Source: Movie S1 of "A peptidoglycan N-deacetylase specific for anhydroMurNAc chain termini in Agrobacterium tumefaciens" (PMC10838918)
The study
The authors study how the plant pathogen A. tumefaciens, a rod-shaped bacterium that grows from one pole, modifies its peptidoglycan cell wall. They focus on the protein MdaA, which carries a signal peptide predicted to send it to the periplasm.

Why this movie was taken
It is part of the work on where MdaA sits in the cell. Wild-type cells carry a plasmid with MdaA fused to sfGFP (green), switched on with 0.2 mM cumate for 2 h in liquid minimal medium (ATGN). Cells were then placed on an ATGN agarose pad and imaged. Green shows the fusion protein; there is a single panel. The supplied legends call Movie S1 phase contrast and Movie S2 fluorescence, but this file shows green fluorescence, so the labels may be swapped. They give one image every 10 min, 19 frames; this file has about 45 distinct frames, so the interval is uncertain. No clock or scale bar is known.

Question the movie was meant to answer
Where in the cell is MdaA-sfGFP, and does its distribution change over time?

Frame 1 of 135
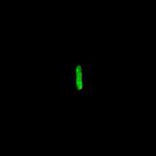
A single Agrobacterium cell carries MdaA-sfGFP along its whole length, with no single dominant focus at a pole or at midcell. Its envelope has an inner membrane, a thin periplasm holding the peptidoglycan mesh, and an outer membrane. In this species, other work shows that new wall is inserted mainly at the new pole; later, polar growth stops, insertion shifts to midcell and the cell divides, giving each daughter a fresh growing pole (PMC8546619). Enzymes that remodel the wall could therefore work at these growth zones or throughout the older wall. The movie asks which pattern MdaA follows, and whether it changes as the cell grows.

Cumate has switched on the plasmid copy, and the predicted signal peptide should send the fusion into the periplasm. sfGFP can fluoresce there after export, but also in the cytoplasm (PMC3962181), so brightness alone does not prove export. The fusion forms brighter patches along the sides, near one end and toward the opposite pole, which could reflect envelope-associated protein. At this resolution and compression, however, a cytoplasmic pool cannot be excluded, and small patches may be unreliable. The fusion shows no clear constriction, but the paired phase-contrast movie, apparently of the same cell, already shows a shallow waist near midcell, so the cell is probably late in elongation. One frame cannot reveal which pole is growing.

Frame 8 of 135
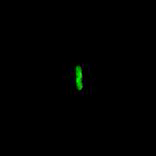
MdaA-sfGFP stays spread along the whole cell, but its brighter patches have been rearranged. The patch near one end and the paired patches toward the other have faded, while new ones lie along one flank and, on the opposite flank, near midcell. In paired phase contrast the cell is only about 2% longer and its shallow waist is unchanged, so the shift is not tied to visible growth or division.

If real, the rearrangement suggests that MdaA is not held at one growth zone, and that molecules bind and leave the envelope at many sites. In other bacteria, free periplasmic proteins spread quickly, whereas peptidoglycan-bound Pal in E. coli needs about ten minutes to refill roughly 60% of a bleached zone (PMC7066135). By the legend, ten minutes separate these two images, so even slowly exchanging protein could rearrange unseen, and no patch can be followed from one place to another. A slight roll or focus change, noise or compression could also produce the change. The midcell patch alone is not evidence of recruitment to a division site.

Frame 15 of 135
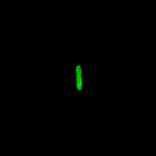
MdaA-sfGFP has been redistributed again while staying along the whole cell: the flank and midcell patches of the last note have faded, and the sides are now more even. That the midcell patch did not last argues against a stable division-site assembly there, and the shallow waist in paired phase contrast has barely deepened. Because another ten minutes separate this image from the last, no patch can be tracked. The turnover fits protein that binds briefly at many envelope sites, but focus, noise and compression remain alternatives.

Around one pole, the fusion now forms a curved rim over a small dimmer interior. Protein in the periplasm or on a membrane would give such an outline, whereas a purely cytoplasmic pool should fill the pole; this is a hint of export, not proof, at this resolution. The rim is no brighter than the rest of the cell, so it does not show recruitment to a growth pole. The cell is only about 3% longer than at the start, so wall growth probably does not explain the new pattern.

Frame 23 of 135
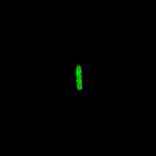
MdaA-sfGFP still occupies the whole cell, but its envelope-like outline no longer stands out at the same pole. There the dim interior has largely filled in, while at the opposite pole the fusion now lines both sides and the tip around a slightly dimmer center. An outline that shows at one pole and then the other fits protein spread through the periplasm or on a membrane, and argues against stable recruitment to a single growing pole. It adds only a little to the earlier hint of export, because such small gaps could be noise, and signal across the cell's center could come from envelope above and below or from a cytoplasmic pool.

Along one flank the fusion forms a broken row of patches, and the other flank is brightest in the half away from the newly outlined pole. These could be short-lived binding sites on the wall or membrane, but ten minutes passed between images, and slight focus shifts, noise or compression may explain the change. In paired phase contrast the cell has lengthened only about 4% since the start and its waist remains shallow, so nothing links this redistribution to growth or division.

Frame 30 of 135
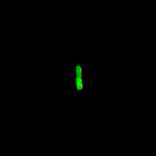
MdaA-sfGFP is now uneven between the two halves of the cell: the half nearest the pole outlined in the last note is clearly brighter, by about a third, while the other half, brighter along one flank before, has dimmed. The tip of each pole still carries signal around a small darker spot, so the fusion remains present at both ends rather than collecting at one growth pole.

Freely diffusing protein should even out between halves quickly, so a real difference would need more binding sites on one side or a barrier between them. The brightness steps up close to the shallow waist seen in paired phase contrast, but a completed septum is unlikely because that waist is no deeper than before. One image cannot separate a real difference from compression or a tilt that brings one half into better focus.

The brighter half also bulges slightly on one flank. Phase contrast shows the same half as a little wider than the waist, so part of the bulge is probably the cell's shape. The cell is about 5% longer than at the start, a slow elongation that cannot be assigned to either pole.

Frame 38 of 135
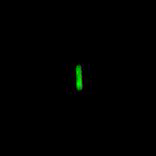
MdaA-sfGFP has become more even along the cell: the sharp step near midcell is gone, leaving a gentle gradient toward the half that was brighter, with its peak set back from the pole. That half is still brighter, by nearly a fifth rather than a third. This smoothing weakens the idea of a barrier between the halves. It fits mobile protein spreading through a continuous compartment, but ten minutes passed unseen, so compression or a small change in tilt could explain both the step and its loss.

The flank bulge has also mostly flattened in the fusion's outline. Newly built wall would not normally retract this way, and paired phase contrast still shows that half wider than the waist, so the fusion's outline is an unreliable guide to shape here.

The fusion no longer outlines dark spots at the poles, which leaves the hint of export no stronger. Neither pole gathers a dominant focus. Phase contrast shows the cell about 8% longer than at the start and its waist beginning to deepen on both sides just past midcell, probably the first stage of division. MdaA forms no band there.

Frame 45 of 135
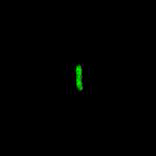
MdaA-sfGFP has shifted from a smooth gradient to separate patches along the whole cell. The half that was dimmer has brightened to match the other, so the gradient was not a fixed polarity. Patches returning at different sites along both halves fit a protein that binds briefly at many places on the wall or membrane. Again they appear between images ten minutes apart, so refocusing or compression could produce them.

In the newly brightened half, the fusion surrounds a small dimmer spot set back from the pole. Envelope protein around a less labelled cytoplasm could look like this, but so small a gap adds little evidence for export.

At the opposite pole, one shoulder now carries a patch while the other has dimmed, making the tip look skewed. Paired phase contrast shows that end of the cell leaning the same way, so part of the skew is real shape, although it does not identify a growing pole. The phase-contrast waist is about as deep as in the last image, just past midcell toward that pole, and MdaA does not gather at it.

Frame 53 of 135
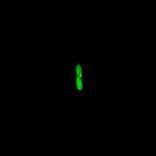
MdaA-sfGFP is again weighted toward one half of the cell: the half that had brightened in the last note has dimmed, while the other has largely kept its signal and is about a fifth brighter. Because the bias returns to the same half as before, a modest excess of protein or binding sites there remains possible. So does a tilt that keeps that half in better focus. Uniform bleaching would not dim one half alone.

In the dimmer half, the fusion forms a compact patch on one flank near midcell and a weaker one opposite, farther toward the pole. They are offset rather than a ring. Paired phase contrast shows the cell clearly constricting on both sides just past midcell, in the brighter half, and neither patch lies at that furrow. Septal wall is therefore probably being built without MdaA collecting there.

At the pole of the brighter half, the fusion now curves around both shoulders, so the uneven patches of the last note did not last. This outline fits envelope protein, but it appeared over ten unseen minutes. The cell is about 9% longer than at the start, most of it gained earlier, so growth does not explain the new pattern.

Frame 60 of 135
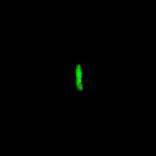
MdaA-sfGFP is now strongest along the cell body and weaker toward both poles, the opposite of what recruitment to a polar growth zone would give. The half that was dimmer has brightened past midcell, while the other has faded near its pole. This reversal weakens the lasting bias between halves that I reopened in the last note.

The fusion is brightest along the cell's long axis rather than at its edges, and the curved outline at the recently outlined pole is gone. A cytoplasmic pool would fill the center this way, but so would periplasmic protein above and below it in so narrow a cell, so this does not decide between them.

The offset flank patches have also been replaced. Paired phase contrast shows the furrow deepening just past midcell, leaving a longer compartment and a shorter one; the shorter is the half that has often been brighter. MdaA forms no band at the furrow, so the switch to division is not drawing it there. The cell is about a tenth longer than at the start.

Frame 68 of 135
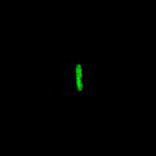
MdaA-sfGFP still fills the whole cell, with its brightest strip along the long axis from midcell into the half that faded in the last note. The two halves now hold nearly equal total signal, so this is a narrow peak rather than a real return of the bias. Neither pole holds a dominant focus, so recruitment to a polar growth zone remains unsupported.

The cell is dividing: one flank of the fusion dips inward just past midcell, exactly where paired phase contrast shows a deep furrow on both sides. The fusion's opposite flank stays nearly straight, probably because blur in the fluorescence hides the shallower side of so small a furrow. In wild-type cells, other work places the constriction near midcell with a bias toward the new pole (PMC5900048), so the shorter compartment, beyond the dip, is probably the new-pole one.

MdaA forms no band at the furrow and is slightly dimmer there than on either side. Whatever wall remodelling septation needs, the protein is not visibly concentrated for it. The cell is about a tenth longer than at the start, but this image alone does not show which end extended.

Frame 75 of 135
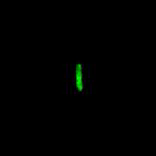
MdaA-sfGFP now lies mostly in a broad stretch from midcell into the half that has often been brighter, while the far third of the other half has dimmed, apart from a small patch at its tip. A modest difference in protein or binding sites between the halves remains possible, but better focus in one of them would look the same.

The flank dip has filled out in the fusion's outline, but the furrow has not relaxed: paired phase contrast still shows a deep, two-sided constriction at the same place. The change is therefore in the fluorescence, probably blur or focus covering the notch. The fusion is bright at the furrow, yet it spreads along the axis instead of forming a narrow band, so it does not suggest recruitment to the division site.

The signal again runs through the cell's center rather than outlining it, which adds nothing to the case for export. Cell length in phase contrast is unchanged since the last image, so elongation has stalled while the cell stays constricted. In this species, other work shows polar growth ending before septation (PMC8546619), which would fit.

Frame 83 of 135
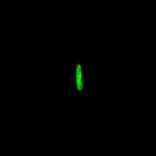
MdaA-sfGFP has evened out again along most of the cell: the far third that was dim has partly brightened, while the strongest signal still runs along the axis from midcell into the half that has often been brighter. Recovery of the dim end suggests it had not lost its binding sites, and would fit protein still able to pass the furrow, although better focus at that end would look the same. The bias has shrunk rather than reversed, so a modest difference between the halves remains possible.

At the pole of the brighter half, the fusion now curves around a small dimmer spot, as envelope protein around less labelled cytoplasm would. Such outlines have come and gone at both poles, and the signal still fills the center elsewhere, so export remains unproven. Neither pole gathers a dominant focus. Paired phase contrast shows the deep furrow persisting just past midcell with no further elongation; the fusion runs straight across it without a band, so MdaA is not visibly tied to septation.

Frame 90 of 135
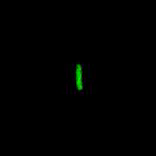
MdaA-sfGFP stays spread along the whole cell, with a slightly weaker and narrower peak along the axis from midcell into the half that has often been brighter. The bias between halves is about a tenth, so any lasting difference in protein or binding sites must be modest. Total signal has fallen about 7% since the last image; bleaching, a focus change or slow loss of the protein could each explain so small a drop.

At the brighter half's pole, the fusion has filled the dim spot and sits in a patch on one shoulder, so the outline I noted there did not last. At the opposite pole, a dimmer spot now lies beneath one shoulder, with a patch on the other flank. Brief binding at scattered envelope sites could produce these exchanges, but ten minutes passed between images and they cannot be tracked. Paired phase contrast shows the furrow at about its deepest so far, with no more elongation. Without a dominant polar focus or a band at the furrow, MdaA still looks dispersed rather than tied to a growth zone.

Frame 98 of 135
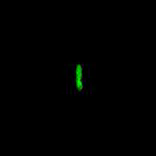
MdaA-sfGFP still runs without a break through both halves, but one flank now has a sharp, dim notch just past midcell, in the half that has often been brighter. The notch is the division furrow: it lies where paired phase contrast shows a deep constriction on both sides, about six-tenths of the way along the cell. The opposite side is indented too in phase contrast, though the fusion there shows only slight dimming. Wild-type Agrobacterium commonly constricts slightly off center, toward the new pole (PMC5900048), so the shorter compartment beyond the notch is probably the new-pole one.

The fusion is brightest along the axis beside and beyond the notch, with no band across the cell, so an advanced division site does not visibly concentrate MdaA. Signal running past the furrow is what unseparated daughters would show, whether it lies in periplasm or cytoplasm. The pole beyond has dimmed and tapers slightly farther out, while the other pole has become rounder and lost its dim spot. Neither gathers a focus as expected from recruitment to a growth pole. Cell length in phase contrast has not increased, so the taper is not growth.

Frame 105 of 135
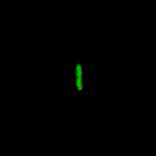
MdaA-sfGFP is again spread fairly evenly along an almost straight-sided outline, and the notch just past midcell has filled in. The furrow itself has not gone: paired phase contrast shows it as deep as in the last image. The notch therefore comes and goes with how sharply the fluorescence records it, not with the wall. The fusion is about a tenth dimmer at the furrow than on either side, so it is still not recruited there.

The fusion's axial peak beside the notch has weakened, leaving the halves nearly equal. Total signal has dropped about 8% since the last image, continuing an earlier decline. Bleaching, defocus or slow loss of the protein could each cause this.

The pole beyond the furrow is blunter, slightly less extended and carries a modest patch, while the opposite pole has one on a shoulder. Signal at both ends does not single out a growing pole, and the cell has not elongated. Ten minutes passed between images, so protein movement cannot be followed; MdaA still looks dispersed.

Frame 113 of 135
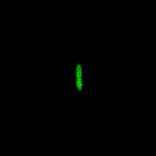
MdaA-sfGFP is weighted again toward the half that has often been brighter, by about a tenth, peaking between midcell and the pole rather than at the pole itself. Total signal has not recovered since the last image, so the stronger peak reflects redistribution, focus or compression, and bleaching may still have caused the overall dimming. The recurring bias keeps a modest difference in protein or binding sites between the halves plausible, but still gives no polar recruitment.

Along one flank of this half, the fusion breaks into a row of small patches ending in a brighter one near the pole. Brief binding to the wall or membrane could look like this, but the patches appeared together between two images and their fine, even spacing makes compression a serious alternative.

The nearby pole has lost its patch and tapers slightly farther out again. Because the same taper reversed before and the cell's length in phase contrast is steady, it is poor evidence of growth. Phase contrast still shows the deep two-sided furrow, now held for several images without separation, and MdaA forms no band across it.

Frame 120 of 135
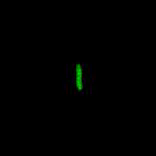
MdaA-sfGFP now forms several soft patches along the cell's axis, the brightest of them in the usually dimmer half. The balance between the halves has hardly moved, however: the other half still holds slightly more signal overall. A modest lasting difference is therefore neither lost nor proven, and focus or compression could shape it.

The row of small flank patches has merged into a smoother strip, so those were not stable assemblies on the wall. Brief binding could explain the exchange, but it happened between two images.

At the pole of the usually brighter half, the fusion has formed a compact patch near the tip. Recruitment to a growth pole could begin like this, yet the patch does not dominate the cell, earlier polar patches there faded, and cell length is steady. Paired phase contrast still shows the deep furrow between two unequal compartments, with no separation, and MdaA is slightly dimmer there than on either side. MdaA still looks dispersed.

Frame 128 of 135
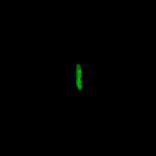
MdaA-sfGFP has drawn back into one continuous strip along the cell's axis, and the compact patch at the usually brighter half's pole has softened and dimmed. A wall-building complex at a growth pole would be expected to hold its protein there as the pole elongates, but this patch faded while cell length stayed constant, like the earlier ones, so polar recruitment remains unsupported. The whole cell has also lost about a tenth of its signal since the last image, so bleaching, defocus or protein loss contributes to the fading.

At the opposite end, the outer third has dimmed while the tip keeps a faint patch. That end dimmed and recovered before, so this probably does not reflect a sealed compartment; a small difference between the ends, or poorer focus there, remains possible.

The separate patches have merged between two images, which short-lived binding, defocus or compression could each produce. One flank dips just past midcell, at the furrow that paired phase contrast shows on both sides. The cell is deeply constricted but its compartments have not separated, and MdaA forms no band between them.

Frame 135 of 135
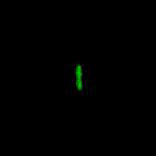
MdaA-sfGFP has refilled the end that had dimmed: its outer third is now bright, with a patch near the tip, and the strongest signal lies in the usually dimmer half. This reversal weakens the lasting difference between ends that I left open in the last note. It could mean protein still passes between the compartments, although the change could also be focus or compression. The fusion's outline now narrows on both sides near midcell, and its signal there is about a quarter lower than on either side, so the furrow shows in MdaA as a gap rather than a band.

Over the movie, MdaA stays dispersed along the cell, with no patch persisting at a pole or at the division site as a stable growth-zone complex would. The patches and outlines fit brief envelope binding, but periplasmic location remains unproven because the signal often fills the center.

Paired phase contrast shows that this cell did grow and start to divide. It lengthened about a tenth over the first 80 minutes, then stopped; its furrow deepened over roughly the first half of the movie and then stalled without separation by three hours. The movie therefore tests MdaA through late elongation and constriction, but not through daughter separation or new polar growth.

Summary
MdaA-sfGFP, made from a cumate-induced plasmid and predicted to enter the periplasm, stays dispersed along one Agrobacterium cell from frame 1 to frame 135. The file holds 19 distinct images, matching the legend's ten-minute interval and about three hours in all. Other work shows that this species builds new wall mainly at one pole and later at midcell (PMC8546619), so a protein tied to growth should hold a focus there. None persists: the patches along the flanks in frame 1 are replaced by other patterns, and a polar patch in frame 120 softens by 128. The paired phase-contrast movie, apparently of the same cell, shows that the cell does grow and begin to divide. It lengthens about a tenth by frame 60, then stops. A shallow waist present from the start deepens from about frame 38, becomes a deep two-sided furrow slightly off center by frame 68, and stalls from about frame 90 without separation. The flank dips in the fusion at frames 68, 98 and 128 lie at this furrow, and frame 135 narrows on both sides. MdaA forms no band there and in the late images is about a tenth dimmer at the furrow than beside it. The half that becomes the shorter compartment is often brighter (frames 30, 38, 53, 75), but the difference averages only about 7% and reverses in frames 45, 60 and 135. Total signal falls about a quarter between frames 83 and 128, through bleaching, defocus or loss of protein.

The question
The movie largely answers where MdaA does not gather. MdaA-sfGFP lies along the whole cell, without a stable polar focus or midcell band, as frames 1, 38, 68, 105 and 135 show, and this holds as the cell goes from late elongation into deep constriction. Its fine distribution appears to change, but images are ten minutes apart and most patterns do not carry over from one to the next, so real protein movement is not established. Rim-like outlines at the poles in frames 15, 23 and 83 hint at envelope protein, but signal averaged over many images peaks along the cell's center, as either a cytoplasmic pool or blurred envelope signal could in so narrow a cell. Periplasmic location is therefore not shown. One cell, which never separates, cannot say where MdaA goes when daughters resume polar growth.

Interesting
First, MdaA does not follow the wall-building machinery to the furrow. Other dispersed wall enzymes are known here: several LD-transpeptidases fused to sfGFP are spread over the cell, while others sit at or near a pole (PMC11527210). MdaA may act on wall throughout the cell, or be overproduced beyond its binding sites. Confidence in the missing band is moderate. A natively expressed fusion, imaged in many dividing cells beside a midcell enzyme as positive control, would separate these.

Second, the shorter compartment is often slightly brighter. Wild-type constrictions lie near midcell with a bias toward the new pole (PMC5900048), so this compartment is probably the new-pole one, whose sidewalls keep being remodelled (PMC8546619). More MdaA substrate there is possible. Confidence is low, because the bias is small and reverses, and tilt could mimic it. Pulse-labeling the wall with a fluorescent D-amino acid in many cells would test whether the bias follows wall age.

Third, the cell stops elongating and its furrow stalls for roughly the last hour or more. Polar growth normally ends before septation, but failure to separate suggests slowed division. Its cause is not shown: the induced protein, the pad or illumination could each contribute. Timed phase-contrast imaging of induced, uninduced and unilluminated cells would distinguish these.

